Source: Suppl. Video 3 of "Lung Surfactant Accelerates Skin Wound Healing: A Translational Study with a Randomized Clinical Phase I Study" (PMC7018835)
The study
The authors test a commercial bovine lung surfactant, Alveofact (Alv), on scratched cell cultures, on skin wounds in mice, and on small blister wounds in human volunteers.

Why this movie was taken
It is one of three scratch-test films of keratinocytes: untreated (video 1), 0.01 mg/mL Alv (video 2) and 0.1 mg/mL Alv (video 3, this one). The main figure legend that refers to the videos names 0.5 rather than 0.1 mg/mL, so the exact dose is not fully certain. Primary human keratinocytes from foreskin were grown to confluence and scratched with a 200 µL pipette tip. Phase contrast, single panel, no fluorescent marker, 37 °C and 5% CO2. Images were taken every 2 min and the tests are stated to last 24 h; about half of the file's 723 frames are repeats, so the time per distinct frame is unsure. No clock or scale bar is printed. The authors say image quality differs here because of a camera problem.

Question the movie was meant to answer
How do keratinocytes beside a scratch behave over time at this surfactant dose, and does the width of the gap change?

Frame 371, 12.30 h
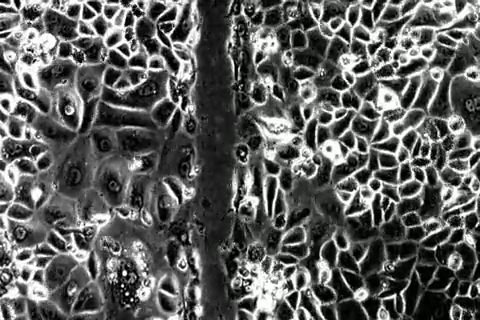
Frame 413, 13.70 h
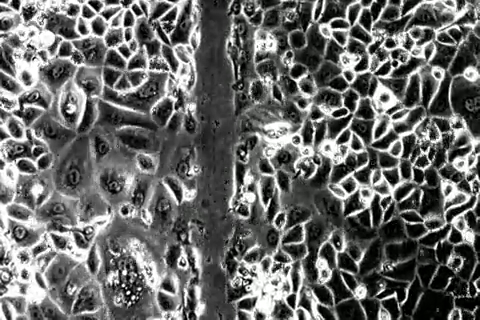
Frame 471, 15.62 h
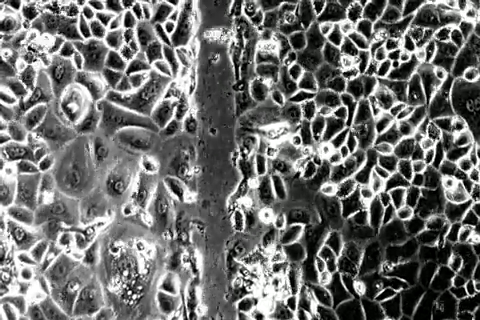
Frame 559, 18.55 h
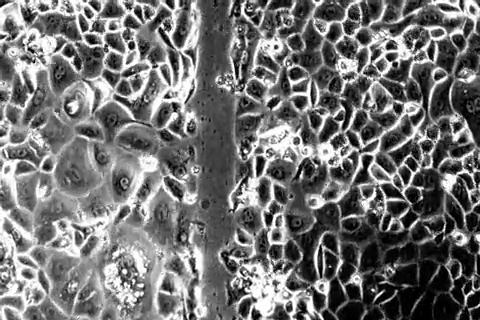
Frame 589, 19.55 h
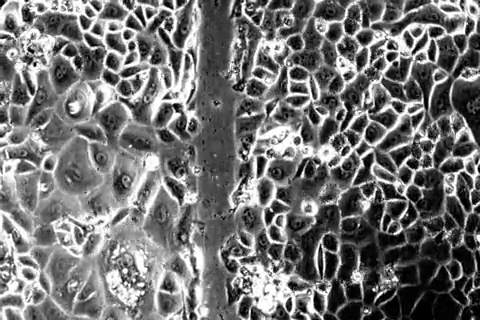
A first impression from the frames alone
Possible cell-in-cell structure: a bright compact body sits inside a ringed oval cell for about ten labelled hours. Seen: a spindle-like cell in a star-shaped group brightens by about 11.6 h and holds a bright round body by about 12.3 h. At 15-16 h it shows nested outlines around a bright core. A bright crescent lies beside it from about 17.8 h, and the core is still present at 22 h and smaller by 23.2 h. Known: epithelial cells can engulf a live neighbour (entosis) or a dead one, giving nested outlines and a crescent-shaped host. Inference: this keratinocyte may have taken in a neighbour that was losing substrate adhesion, which would fit the unstable adhesion elsewhere in the film. A rounded cell lying on top, a large vacuole or a domed, differentiating cell would look similar, and one phase image plane cannot separate them. The earlier notes do not mention it.

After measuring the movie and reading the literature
Skin cell overruns a small bright body
In one skin cell near the scratch, a bright nucleus-sized body appears beside the nucleus where a small refractile body had lain since the first frame; the body barely moves while the cell slides over it, so whether it is inside, under or on top of the cell is not shown.

Whether anything is inside this cell cannot be tested: there is one phase-contrast plane and no dye. The case is one cell in one film.

What is seen is real. A few cells behind the scratch edge, a keratinocyte shows a nucleus with its nucleolus and, beside it, a separate closed ring (frames 313-330). The ring is about nucleus-sized, greyish inside at first, then brightens until it clips and has shrunk by the last valid frames. The spindle-shaped cell meanwhile rounds into an oval with concentric outlines. The ring starts earlier than the first reader stated.

Two parts of the original description do not support a cell-in-cell. The bright crescent is a neighbour's thick edge outside the host. Nested outlines also surround ordinary central nuclei in both other films, so they are not diagnostic.

The earlier frames change the reading. A small refractile body already lay here at frame 1. It became a lens wedged between two cells, then a granular clump, and the ring later formed within about five pixels. A small bump on the border can be followed to frame 269 and a fringe from 283; between them the link is not resolved, and filtered frames show a dark spot beside the nucleus from 265.

A co-movement test came out against simple internalisation. From frame 313 to 553 the host's outline moved about 12 pixels toward the gap while the body moved about one. Patch registration gave the same order but a much smaller difference. This suits a remnant stuck to the dish that the cell slides over. It weakens a vacuole carried in the cell and an engulfed neighbour, though neither is excluded. After 553 the body shifts about four pixels.

I therefore favour a cell overrunning a remnant (about 60%), more likely under or over the cell than inside it, with a new vacuole next (about 28%) and live-cell entosis unlikely (about 5%). That the remnant was a dying cell is inference.

The end is missing: after frame 699 the file replays frames 225-247. Hours follow the labels only.

In the passages, Fig. 1, Suppl. Fig. 1 and supplement text examined, the paper treats scratch tests only as gap closure. Entosis in attached cells is known, with enclosure shown by electron microscopy, and epithelial clearance of corpses is known (abstract). What remains is one ordinary, unproven example with no link to surfactant.

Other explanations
1. New vacuole or degenerative body beside the nucleus of a stressed or differentiating cell, about 28%. For: appears beside the nucleus, ring first and filling later; watery vacuoles look bright in positive phase; Fig. 1a shows paranuclear lipid vacuoles at 0.01 mg/mL. Against: it stays nearly fixed while the host outline moves 12.5 px; it is single and nucleus-sized, far larger than the roughly micrometre vacuoles of Fig. 1a; a remnant had lain there.
2. Entosis of a live neighbour, about 5%. For: host rounding, persistence. Against: no intact neighbour is seen crossing a border in the sampled frames; the candidate was already small and refractile at frame 1; no nucleus seen in the body; the crescent belongs to another cell; the body does not travel with the host until 553.
3. Phase halo of one domed cell or its own nucleus, or other, about 7% for the bright body. For the nested rings alone this is the likely explanation: both other movies show them round plain nuclei (2 of 2).

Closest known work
Nearest opened: PMC5624876 (passages), entosis in adherent A431 and MCF7 cells, 1.5-2% of cells, 13 MCF7 cells traced; host nucleus crescent-shaped and pushed aside, host rounds up while the inner cell is degraded, stages about 1, 7, 3, 3 and >24 h. Same: host rounding, hours of persistence, late shrinkage. Differs: tumour lines, a whole inner cell in a vacuole, enclosure shown by electron microscopy; here no enclosure shown and the body barely moves with the host.
PMC5505699 (opened): mitosis-driven entosis in adherent human epithelia; wild-type cells can host. No mitosis seen here.
PMC11599563 (opened): bright phase-contrast vacuoles growing over hours after ion loss; supports the optics of the vacuole rival.
PMC5712531 (abstract only): epithelial cells have long been known to engulf apoptotic cells. PMC13522565 (abstract only): live imaging of this in zebrafish embryos. PMC2939051 and PMC4649843 (abstracts only): senescent human keratinocytes die with high autophagy.
Left as new: at most one unlabelled example of a primary keratinocyte overrunning a remnant behind a scratch; no such example turned up in 10 searches, which match titles and abstracts only.

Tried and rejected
Automatic brightest-spot tracking jumped to the cell border and was discarded; part of a check may share this, so only its clipping fraction is used. Hand-seeded fits are in checks, so they are not blind. Fine texture is higher at the site (about 27-43, frames 141-300 apart from 21 just after) than in nearby cytoplasm (about 8-15), but the site lies on a bright border, so it does not prove continuity. Patch registration gave a much weaker body-host difference than border tracking (2.7 versus 3.6-4.5 px). A blob search gave 368-387 bright spots per window and could not separate inclusions from junction corners, so no frequency is claimed. My first report said the body shifts with the host; the co-movement test shows this is untrue for frames 313-553. A second bright oval cell at about (390,100) flattened by about frame 500 to show a dark central nucleus: not a second case.

